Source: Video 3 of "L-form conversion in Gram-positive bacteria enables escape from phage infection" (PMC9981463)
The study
The authors expose Listeria monocytogenes and Enterococcus faecalis to phages, or to purified phage endolysins (enzymes that cut the peptidoglycan cell wall), in media of different osmotic strength, and follow what happens to the cells.

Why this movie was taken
It follows live cells after adding endolysin in ordinary hypotonic medium, for comparison with a companion movie in osmoprotective medium. Walled L. monocytogenes strain Rev2 cells carrying chromosomally integrated eGFP (green, made by the bacteria themselves) were mixed with about 1 µM purified Ply006, the endolysin of Listeria phage A006, and immediately mounted on hypotonic agar at 30 °C. Single panel; it appears to be green fluorescence overlaid on a grey transmitted-light (phase contrast) image. The printed clock runs from 0.0 to 536.2 s over 384 frames, about 1.4 s apart if evenly spaced. The enzyme was added before filming; the exact delay is not stated. Scale bar 2 µm.

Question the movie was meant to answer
Do the shape, integrity and green signal of the cells change during endolysin exposure in hypotonic medium, and if so how and when?

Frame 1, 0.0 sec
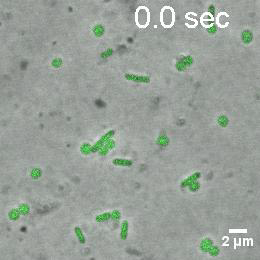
Listeria monocytogenes is normally a rod because a thick, cross-linked peptidoglycan wall surrounds a soft membrane and bears the turgor of its concentrated cytoplasm. Phages make endolysins to cut that wall from within at the end of infection. Here purified Ply006 acts from outside, which is possible because Gram-positive bacteria have no outer membrane to shield the peptidoglycan. In hypotonic medium water is drawn into the cells, so the experiment asks what happens to a membrane that loses its support. Cytoplasmic eGFP serves as an integrity marker: it stays in while the membrane is sealed and should escape if the membrane ruptures.

The wall attack is apparently already under way, since the enzyme went in before filming. About nine cells are still rods, roughly 1.5–2.6 µm long, but many are spheres a little over 1 µm across, the shape a membrane takes once the wall no longer constrains it. Some spheres lie against a rod or at its end. They could be protoplasts squeezing out through local wall breaches or merely neighbours in contact; one view cannot decide. Rods and spheres alike are filled with eGFP, so these membranes still hold their contents. Faint grey bodies without eGFP may be cells lysed earlier, or just debris.

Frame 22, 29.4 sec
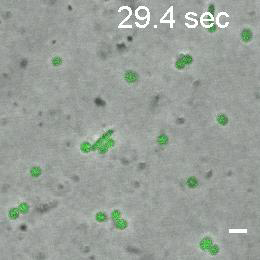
Ply006 is now tipping the cells over in seconds, with two outcomes: escape as a sphere or lysis. The longest isolated rod, about 2.6 µm, is whole at 1.4 s and a sphere about 1.5 µm across at 2.8 s. Its total eGFP is unchanged within about 5%, so the membrane stayed sealed as the shape collapsed. The sphere sits at one end of the old rod, about 0.7 µm from its middle, which would fit escape near a pole, but no breach or empty wall is resolved. Two more rods round up at 9.8 and 16.8 s. Wall cutting is probably gradual, with turgor driving the fast final step.

Other cells lose eGFP abruptly. A short rod rounds up at 4.2 s and is empty at 5.6 s, so its sphere lasted barely a second. Two other rods empty at 4.2 and 19.6 s with no rounded stage between consecutive frames, and a lone sphere fails at 23.8 s. Rounding up therefore only postpones rupture in hypotonic medium. Most spheres still retain eGFP.

A rod-and-sphere pair becomes one sphere at 18.2 s. The total eGFP halves in that step, so one partner lysed; completed extrusion would have conserved it. Another rod rounded up separately from the sphere at its end, so that sphere was a neighbour, not its extruding protoplast.

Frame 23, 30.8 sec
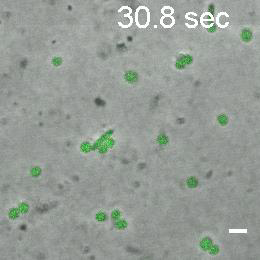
No cell visibly rounds up or lyses in these 1.4 s. Every eGFP-filled body persists with its shape and signal essentially unchanged, including the large sphere formed from the long rod, which has now held its contents for about 28 s. A membrane stripped of much of its wall support can therefore stay sealed for a while even in hypotonic medium. Water entry may have slowed as the osmotic difference shrank, or remnants of wall may still share the load; the images cannot separate these.

The quiet interval also fits the earlier pattern of cells failing one at a time, probably because wall damage and membrane strain reach their limits at different moments in each cell. The elongated cell in the central cluster still keeps its rod shape and eGFP beside neighbours that are already round, so the population remains out of step despite sharing the same enzyme bath.

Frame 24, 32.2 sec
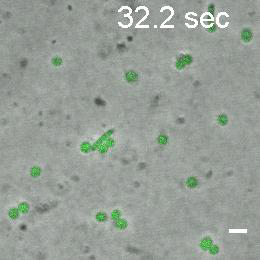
The cells stay in the same metastable state for another 1.4 s. No cell clearly rounds up or lyses, and every eGFP-filled body is still present, so no membrane has visibly failed. Small differences in brightness and outline are no larger than the frame-to-frame flicker. In the central cluster, the rod stands out more clearly from the spheres beside it, but this is too slight to count as a shape change or separation.

That rod is informative because it still holds its length while touching cells that are already round. Enough of its wall presumably remains load-bearing, although Ply006 is probably still cutting bonds that the images cannot show. In the compact pair of eGFP-filled cells nearer the clock, a grey patch without eGFP persists against them. It could be an emptied cell or shed wall, but its origin is not seen here.

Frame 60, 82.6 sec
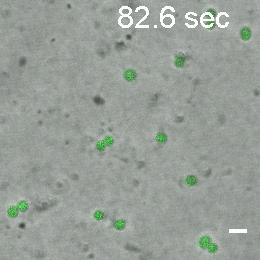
Lysis now dominates: membranes that had held for half a minute fail one after another, and about seven of some 21 eGFP-filled bodies are lost. The rod in the central cluster goes first, at 33.6 s, and one sphere of the pair near the scale-bar side follows at 35.0 s. One member of the compact pair near the clock fails at 47.6 s, two lone spheres at 54.6 and 61.6 s, and finally a cluster sphere at 81.2 s and another lone sphere at 82.6 s.

The rod is whole in one frame and reduced to faint grey specks in the next, so keeping its shape did not protect it; any rounded stage lasted less than 1.4 s. Each sphere likewise holds its eGFP until it vanishes within one such step, favouring rupture over slow leakage or bleaching. Ply006 probably acts here by removing support, with osmotic water entry doing the bursting. Survivors remain bright even beside lost neighbours.

Rounding up has not finished either. The body partly hidden by the clock had a narrow rod-like end, which widens and draws in by about half a micrometre between 54.6 and 57.4 s. That wall therefore gave way nearly a minute into the movie, and this membrane stayed sealed.

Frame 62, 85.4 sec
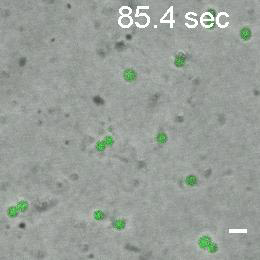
The surviving membranes all hold through this 2.8 s interval. About 14 eGFP-filled bodies remain, none is lost, and none clearly rounds up or swells beyond flicker. After the recent lysis this is a pause, too short to show that the remaining cells are more resistant. It fits membranes failing one at a time, with water entry and residual wall support probably differing from cell to cell.

Three touching pairs keep both partners, so contact with a neighbour does not trigger immediate failure. The cell near the clock still retains eGFP beside its grey patch, now seen as a rim-like cap. That cap could be a wall remnant or an emptied neighbour, but the cell's own membrane remains sealed.

The body partly behind the clock keeps the form it took when its narrow end rounded up. At about 2.5 µm it is too long for one sphere, so it is probably two stacked spheres, one of them the former rod; the clock hides the join.

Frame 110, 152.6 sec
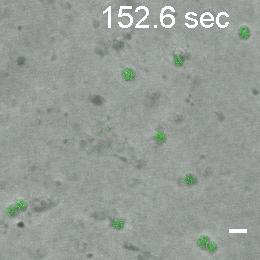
Spheres are still lysing, but more slowly: four of 14 eGFP-filled bodies are lost in 67 s, against about seven of 21 in the preceding active 50 s. The cluster's last two spheres fail separately, at 86.8 and 106.4 s. The body behind the clock goes at 116.2 s, with its two halves emptying within the same 1.4 s step. If they are two spheres, their failures were probably linked; if they share a cytoplasm, one rupture would suffice. A lone sphere near the lower pair disappears at 135.8 s. It stays compact and bright without measurable swelling until it is replaced by a pale grey patch. Rupture needs little stretch: isolated lipid membranes break at area strains below about 2–4% (PMC8564416), too little to resolve here.

The slowdown may mean that the weakest cells went first, leaving those with more residual wall or a smaller osmotic load, though the numbers are small. All ten survivors keep their size but dim gradually together. Photobleaching or focus drift probably explains this shared fading better than simultaneous leakage, and it contrasts with the abrupt losses at lysis.

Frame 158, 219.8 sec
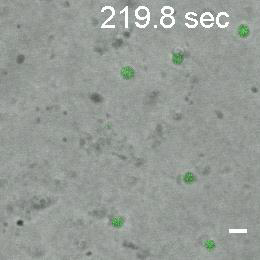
Spheres keep bursting, leaving six of ten still holding eGFP. The touching pair at the edge of the field loses one member at 155.4 s and the other just 1.4 s later, the isolated central sphere fails at 189.0 s, and the larger partner of the pair below the scale bar goes at 201.6 s. Pale grey ghosts or specks remain, as expected when cytoplasm escapes and leaves membrane and wall debris. Four losses from ten cells, after four from fourteen in an equal time, weaken my suggestion that the survivors are more resistant; each cell's risk may be roughly constant.

The near-simultaneous failure of the edge pair suggests that one rupture can disturb a neighbour already close to its limit, though coincidence is possible. It is not a rule: below the scale bar the smaller partner outlives its neighbour. At equal pressure a wider sphere bears more membrane tension, but the field's largest sphere also survives, so residual wall or osmotic load probably matters too.

The shared dimming reverses by 175.0 s as the image sharpens, so focus drift explains it better than bleaching or leakage.

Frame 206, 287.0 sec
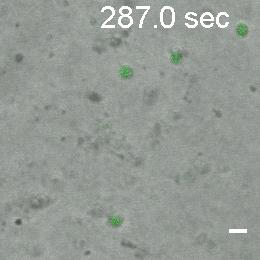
Lysis continues one cell at a time. The six eGFP-filled spheres all hold for just over 50 s, then two fail within 14 s: the sphere beside the grey remnant on the scale-bar side at 273.0 s, and the small survivor of the pair below the scale bar at 287.0 s. Each keeps its size and eGFP until it vanishes within a single 1.4 s step, leaving a pale ghost, so abrupt membrane rupture still fits better than slow leakage. Losing two of six in 67 s remains compatible with a roughly constant risk per cell, though the numbers are now very small.

The small sphere bursts while the largest, about 1.5 µm across, stays sealed, so size alone does not predict failure. Residual wall, solute content or local agar contact may differ between them. The capped cell near the clock also survives. A few percent of the eGFP signal lingers in the ghost of the sphere lost at 273.0 s, and a similar trace in the central debris, perhaps trapped in or bound to lysed-cell remains. Slight late dimming of the survivors accompanies softer focus and need not mean leakage.

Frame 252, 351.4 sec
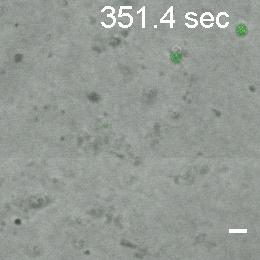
Two more protoplasts lyse, leaving only two of the four eGFP-filled spheres sealed. The largest, about 1.5 µm across and the one that formed from the long rod at 2.8 s, is full at 306.6 s and empty at 308.0 s. Its membrane therefore lasted about five minutes after rounding up, so loss of shape and rupture can be widely separated even in hypotonic medium. It leaves a faint, irregular grey ghost of roughly its own size, probably membrane with residual wall or cytoplasm that has lost its soluble eGFP. The sphere at the opposite side of the field fails at 313.6 s, leaving small grey fragments instead.

Neither sphere visibly swells or gradually loses eGFP beforehand, again favouring sudden rupture: the largest keeps the same width to within about 5% over its last minute and a half. The capped cell and the corner sphere remain bright and round for the last 30 s. The cap now looks more like a small eGFP-free ring, perhaps an emptied vesicle or wall remnant, though focus may sharpen it.

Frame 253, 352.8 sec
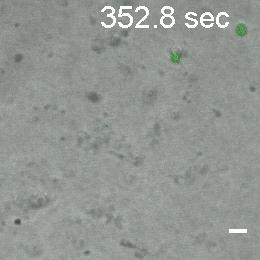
Both remaining protoplasts stay sealed through these 1.4 s: the capped cell near the clock and the corner sphere keep their eGFP and approximate size, so neither membrane has ruptured. The capped cell's signal looks patchier and its edge less even, but the corner sphere's texture shifts too, so this is within flicker and is not evidence of leakage. The lysed cells' grey remains also stay put, as expected for wall and membrane debris held against the agar.

The eGFP-free ring on the capped cell is fainter now, with only a trace of its pale rim left. The whole upper part of the field darkens slightly in this one frame, including empty background, so the fading is probably a brightness flicker and not collapse of a vesicle or wall remnant. The neighbouring protoplast is unaffected. The weak eGFP in the central debris is also barely detectable here, too close to background to call a loss.

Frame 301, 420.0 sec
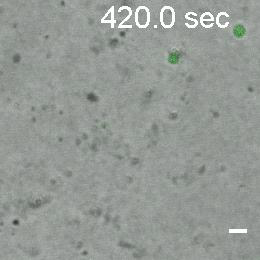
Both remaining protoplasts stay sealed for the whole 67 s, keeping their eGFP and their round shape, about 1.4 µm across in the corner sphere. This is the first interval of this length without a lysis, and no cell has burst for about 106 s. These two may retain more residual wall or have shed enough solute to ease water entry, but neither is visible. With only two cells, the pause is also compatible with the earlier steady risk. Neither fades progressively, which argues against slow leakage. Their slightly crisper edges come with sharper focus from about 375 s, so they are not evidence of swelling.

The eGFP-free cap shows its pale rim again from 354.2 s, the very next frame, so its near-disappearance at 352.8 s was a one-frame brightness flicker, not collapse. Weak eGFP likewise remains detectable in the central debris, supporting a little protein trapped in or bound to lysed-cell remains. The other grey ghosts mostly stay put without regaining strong eGFP, consistent with irreversible lysis.

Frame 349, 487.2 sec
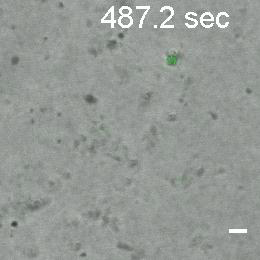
The second-to-last protoplast bursts, leaving only the capped cell sealed. The corner sphere is still round, about 1.4 µm across and full of eGFP at 445.2 s, but its signal is gone at 446.6 s and only a faint grey remnant now marks the place. It shows no progressive fading or obvious swelling beforehand, so even this late loss looks like sudden membrane rupture. Its failure ends 133 s without a lysis and weakens my suggestion that both late survivors were protected: holding out that long delayed rupture without preventing it.

The capped cell keeps its eGFP and approximate size, with the pale-rimmed, eGFP-free cap still against it. More residual wall or a smaller osmotic load could explain its persistence, but so could chance. Faint eGFP flickers in the central debris and stands out more clearly in the ghost of the sphere that burst at 273.0 s, where a trace has lingered since. This is probably protein trapped near the detection limit, not a resealed cell.

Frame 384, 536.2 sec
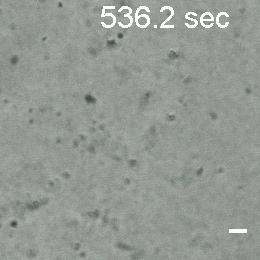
The last sealed protoplast bursts, so no cell in the field still holds its eGFP. The capped cell near the clock is full at 518.0 s and has lost its signal at 519.4 s, with no clear swelling or gradual fading beforehand. Its long survival therefore reflected delayed rupture, not lasting protection. The pale-rimmed cap remains beside a small grey body after the cell has emptied, so it did not depend on that cell's pressure; a wall remnant or an already emptied neighbour still fits.

Every eGFP-filled cell seen here has now lysed, at times spread over nearly nine minutes. Ply006 probably removed wall support from all of them, leaving osmotic water entry to break each membrane when its own limit was reached. The companion osmoprotective movie supports that osmotic role: there, spheres extruded by the same strain under the same enzyme stay filled with eGFP for minutes. Traces of eGFP in debris come and go near background, giving no sign of resealing.

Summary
*Listeria* keeps its rod shape because its peptidoglycan wall bears turgor. Purified Ply006 cuts that wall from outside, and in hypotonic medium water entry then strains the exposed membrane. The enzyme was added before filming, so the field at 0.0 s already mixes eGFP-filled rods with spheres, presumably wall-deficient protoplasts. Four rods round up at 2.8, 4.2, 9.8 and 16.8 s, each within about one 1.4 s frame, and the body behind the clock rounds at its narrow end at about 57 s. Other rods lose their eGFP abruptly with no rounded stage seen. About 21 filled bodies remain at 32.2 s, including one clear rod, which is lost at 33.6 s. The rest then burst mostly one at a time: about 14 remain at 85.4 s, ten at 152.6 s, six at 219.8 s, four at 287.0 s and two at 351.4 s. The last two fail at 446.6 and 519.4 s. Each typically stays full and unchanged in size until its signal vanishes between consecutive frames, leaving grey remains. This favours membrane rupture over slow leakage.

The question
Yes: shape, integrity and eGFP signal all change. Rods become spheres, mostly within the first 20 s (compare 0.0 and 32.2 s), and rods or spheres then lose eGFP abruptly. Losses run from 4.2 to 519.4 s. The frames at 219.8 s (six filled cells), 352.8 s (two) and 536.2 s (none) show the progressive lysis. The movie answers clearly what happens and when each cell fails on its clock. It answers only partly when wall attack began, since some cells were already round. It cannot by itself attribute lysis to Ply006, which needs an enzyme-free control. The companion osmoprotective movie supports an osmotic cause of bursting: extruded spheres there stay eGFP-filled for minutes, some to its end at 628 s.

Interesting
First, survival falls roughly exponentially after 32 s: 21 losses have a mean wait of about 144 s, a half-life near 100 s, with spread almost equal to the mean. Rupture may be a chance event in a strained membrane rather than a fixed delay. Pure lipid vesicles held at constant tension also rupture stochastically with exponential survival (PMC9040846). Confidence is low to moderate with 21 bodies, and differences between cells could mimic the pattern. Many more cells, timed at graded osmolarity, would test it.

Second, rounding may roughly conserve membrane area while volume rises. At half-maximum outlines the long rod, about 2.6 by 0.7 µm, becomes a 1.4 µm sphere: area stays near 6 µm², but volume grows perhaps 1.5-fold, while total eGFP is unchanged within about 5%. The membrane would then have little slack left. Confidence is low because blur affects width and the two outlines differ. A membrane dye with higher-resolution imaging would test it.

Third, the life of the rounded stage varies enormously: one short rod is a sphere for a single frame before it empties, while the sphere from the long rod lasts five minutes. At least three rods empty with no sphere seen, and they may have had one for less than 1.4 s. Breach size, position or speed of opening may decide this. The variation is secure; the cause is a guess. Faster imaging with labelled peptidoglycan and graded Ply006 doses would test it.

